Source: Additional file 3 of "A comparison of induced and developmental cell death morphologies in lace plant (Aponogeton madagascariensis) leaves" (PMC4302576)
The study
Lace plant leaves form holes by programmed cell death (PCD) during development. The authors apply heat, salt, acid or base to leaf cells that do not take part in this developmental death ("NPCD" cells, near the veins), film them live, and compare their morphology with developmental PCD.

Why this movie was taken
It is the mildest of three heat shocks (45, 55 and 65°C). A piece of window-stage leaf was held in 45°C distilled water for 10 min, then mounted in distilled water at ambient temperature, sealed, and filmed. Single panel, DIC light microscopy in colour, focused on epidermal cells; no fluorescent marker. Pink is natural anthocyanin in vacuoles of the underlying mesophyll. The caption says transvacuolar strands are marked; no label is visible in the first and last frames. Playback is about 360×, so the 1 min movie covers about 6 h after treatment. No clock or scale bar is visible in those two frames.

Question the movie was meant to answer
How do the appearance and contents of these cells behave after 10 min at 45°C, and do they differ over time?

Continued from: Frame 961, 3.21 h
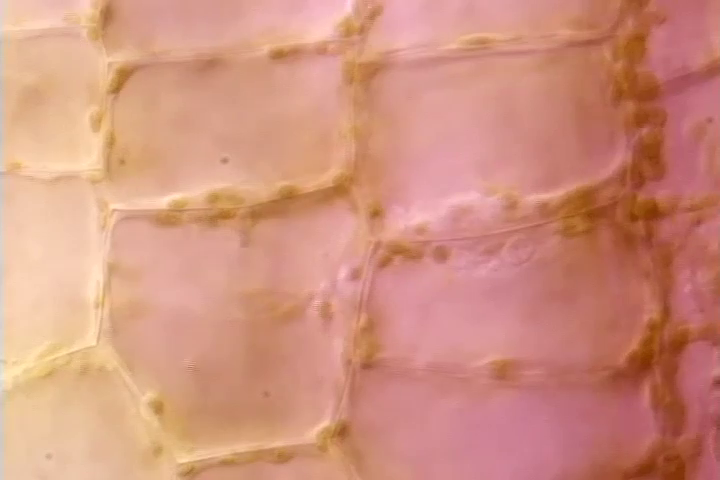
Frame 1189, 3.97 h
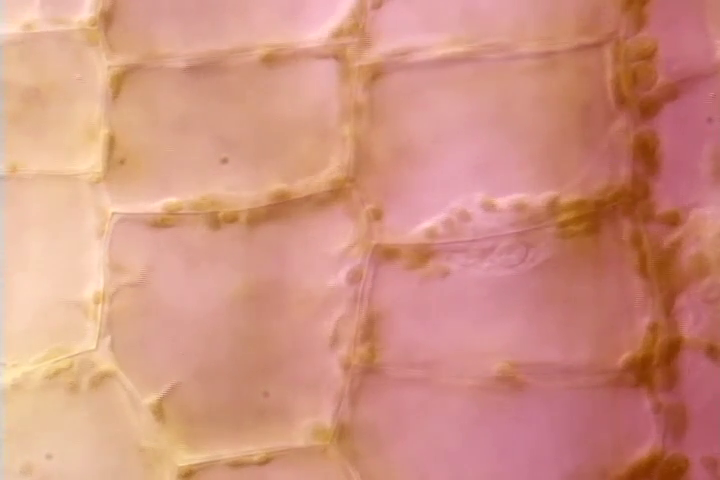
The epidermal cells are still streaming almost four hours into filming, and the central cell is rearranging its strand network. The chloroplast band toward the vein-side wall fades, a few chloroplasts return near that wall around 3.5 h, and then the route empties as others lie along the wall itself. Meanwhile short threads appear and change angle at the opposite wall, leaving small tents there and a forked one nearer the lower corner. These are probably bases of strands that have been re-anchored, so the labelled strand may have been dismantled after all, although its middle could lie out of focus.

The upper pocket swells to a smooth dome, sinks and shifts, and ends with a beaded row of chloroplasts along its crest. Across the wall, the ring-like inclusion stays put inside a smooth lens while chloroplasts repeatedly spread from the corner away from the vein and regroup there. Selective traffic around this steadier body again suggests actin–myosin transport past a nucleus or large vesicle. No protoplast visibly retracts.

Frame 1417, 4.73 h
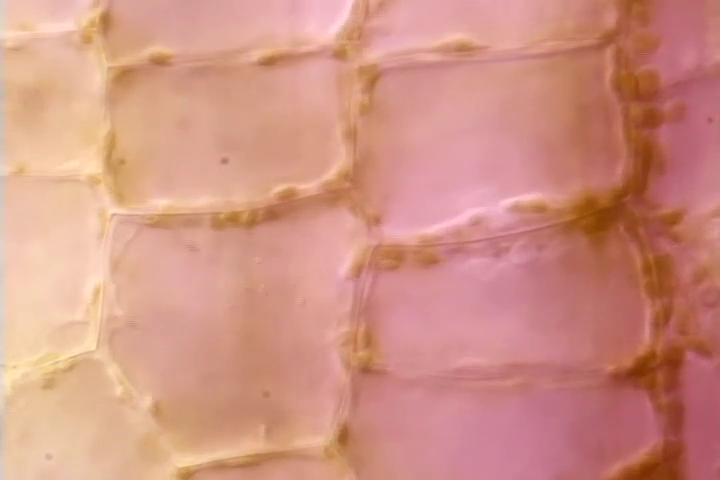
The epidermal cells keep transporting organelles beyond 4.7 hours, while the central cell builds only short-lived projections instead of visibly restoring its chloroplast route. Its forked tent near the lower corner persists to about 4.2 h, a curved contour briefly rounds off that region, and by the end only small tents remain, including one on the lower wall. These are probably strand bases and tonoplast-bounded cytoplasm reshaped as actin-supported anchors shift, although strands could cross out of focus.

The upper pocket loses its beaded crest, swells into a smooth dome around 4.35 h and sinks again as chloroplasts elongate along its vein-side flank. Across the wall, the lower lens thins by about a quarter while the walls stay fairly sharp, so cytoplasm is probably moving out of it. Its ring-like inclusion blurs but scarcely moves, so it remains a steadier body, perhaps a nucleus or vesicle. In the same cell, the vein-side corner wedge flattens, and a chloroplast resting along the opposite wall disappears from view after 4.2 h.

Several cells' corners look rounder, which fits cytoplasmic wedges or a focus change; no clear gap indicates plasmolysis.

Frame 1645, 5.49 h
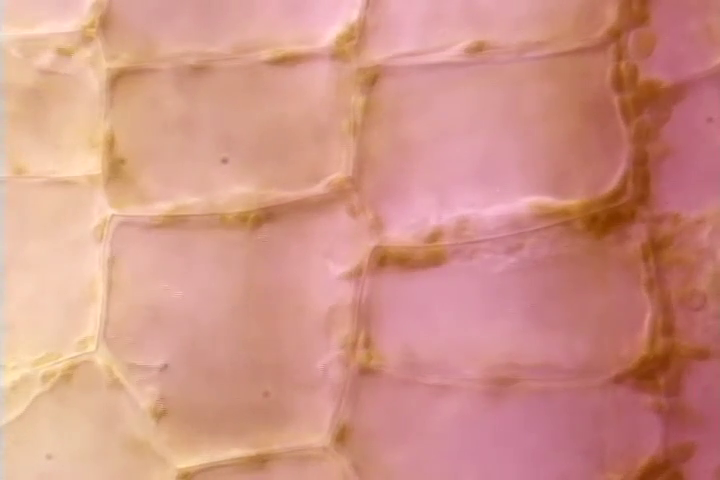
The epidermal cells are still streaming about 5.5 hours into filming, with the clearest traffic now in the lower pocket's cell. Chloroplasts leave its vein-side corner wedge around 5.0 h, forming an oblique chain toward the vein-side wall, and regroup by 5.2 h. A short thread projects from that wall at 5.4 h and is then lost from view. The brief rounding of this corner therefore fits a moving cytoplasmic wedge, probably shaped by actin–myosin transport, better than plasmolysis.

The central cell repeatedly makes short threads and tents on both side walls without restoring its chloroplast route. These are probably bases of strands being re-anchored, or parts of strands crossing the focal plane.

The upper pocket flattens near 5.0 h, partly refills, and ends as a low granular band. Across the wall, the ring-like inclusion is no longer distinct, though granular cytoplasm remains. In two cells farthest from the vein, curved contours now cut across corners; similar ones proved temporary, but slight protoplast retraction cannot be excluded.

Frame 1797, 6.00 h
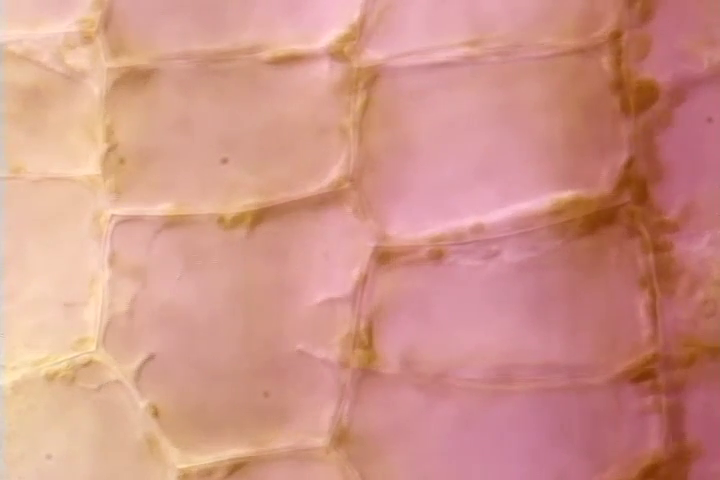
The epidermal cells are still streaming six hours into filming, so they show no visible progression from 45°C treatment to death. In the lower pocket's cell, chloroplasts crowded in the corner away from the vein bulge inward near 5.7 h, then thin out as others gather farther along the adjoining side wall. Chloroplasts also shift along the vein-side wall, probably carried by actin–myosin through the peripheral cytoplasm.

The rounded vein-side corners of both pocket cells become more angular. Of the two contours farthest from the vein, one gives way to small cytoplasmic projections by 5.7 h, fitting tonoplast over mobile wedges better than plasmolysis; the other still crosses its corner and remains ambiguous.

The central cell keeps remodelling strands: a longer thread reaches in from one wall near 5.9 h, then short tents remain on both sides, but the chloroplast route is not visibly restored. The pockets remain thin granular bands. No vacuole visibly collapses, so turgor and membranes probably remain functional.

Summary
The epidermal cells hold a large vacuole under turgor, and thin cytoplasm and transvacuolar strands carry chloroplasts around and across it, probably by actin–myosin transport. After 10 min at 45°C, they kept redistributing organelles throughout the six hours. Until about 3 h, the central cell's chloroplasts repeatedly clustered, ringed and strung out between its side walls; by 2.5–2.6 h the authors' "TVS" label and a second arrow marked strands on both sides of the clump. Paired granular pockets across a shared wall reshaped repeatedly. The upper one, labelled "nuclear displacement", withdrew along the wall toward the vein at about 1.9–2.3 h, spread back by 3.2 h, rose again near 4.35 h, then thinned. The lower one changed visibility with focus, but thinned from about 4 to 5 h while focus was fairly steady. The clump faded at about 3.0–3.4 h, with the walls sharp, and short threads and tents at the walls came and went until 6.0 h. Focus drifted during the first hour and from about 1.4 to 2.5 h; refocusing at 1.08, 2.60 and 3.19 h, and whole-tissue jumps near 0.99 and 3.19 h, were not cell responses. No protoplast clearly retracted and no vacuole visibly collapsed.

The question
The movie largely answers it: the cells look alive throughout, with no definite plasmolysis or tonoplast rupture, though one corner contour remains ambiguous. The study's companion movies give the comparison. Untreated cells also stay alive for six hours, keep moving their contents, and show granular cytoplasm and chloroplast-bearing strands being remodelled. Cells heated to 55°C barely move from the start, changing over three minutes only about a twentieth as much as these cells, and later show labelled tonoplast collapse and membrane retraction. Contents do differ over time at 45°C: the central clump goes, the pockets thin, and overall movement in the last two hours is about 40% below the first two. Untreated movement also fell by nearly half over the first three hours before partly recovering, so none of this is clearly heat damage. Each comparison is one field with its own focus and contrast, and without a viability stain mild stress cannot be excluded. Survival is plausible: in tobacco cells given 10 min heat shocks at 40–55°C, viability fell as temperature rose (PMC8117276), and unheated lace plant cells of this class normally have several strands with associated chloroplasts (PMC3118178).

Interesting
First, the central cell lost its interior chloroplast clump at about 3.0–3.4 h while short strand bases kept forming; the untreated movie kept a chloroplast-bearing strand for hours. This could be delayed heat stress, ordinary variation, or a response to light or the sealed mount. I am fairly confident of the loss at this depth, but unsure of the cause. Actin-labelled z-stacks of heated and untreated cells, under varied illumination, would test it.

Second, the granular pockets faced each other across one wall for hours. Paired nuclei might reflect recent division or shared positional cues, or could be coincidence; confidence is low. DNA staining and a survey of neighbouring cells would show whether pairing is common.

Third, while the upper pocket slid toward the vein and back, a ring-like inclusion about twice a chloroplast's width stayed beside that wall in the lower cell from about 2.1 to 4.7 h. One nucleus may be mobile while its neighbour is anchored, or the ring may be a large vesicle. I am moderately confident of its stability, but not its identity. DNA and tonoplast markers would identify it, and actin or microtubule inhibitors would test anchoring.

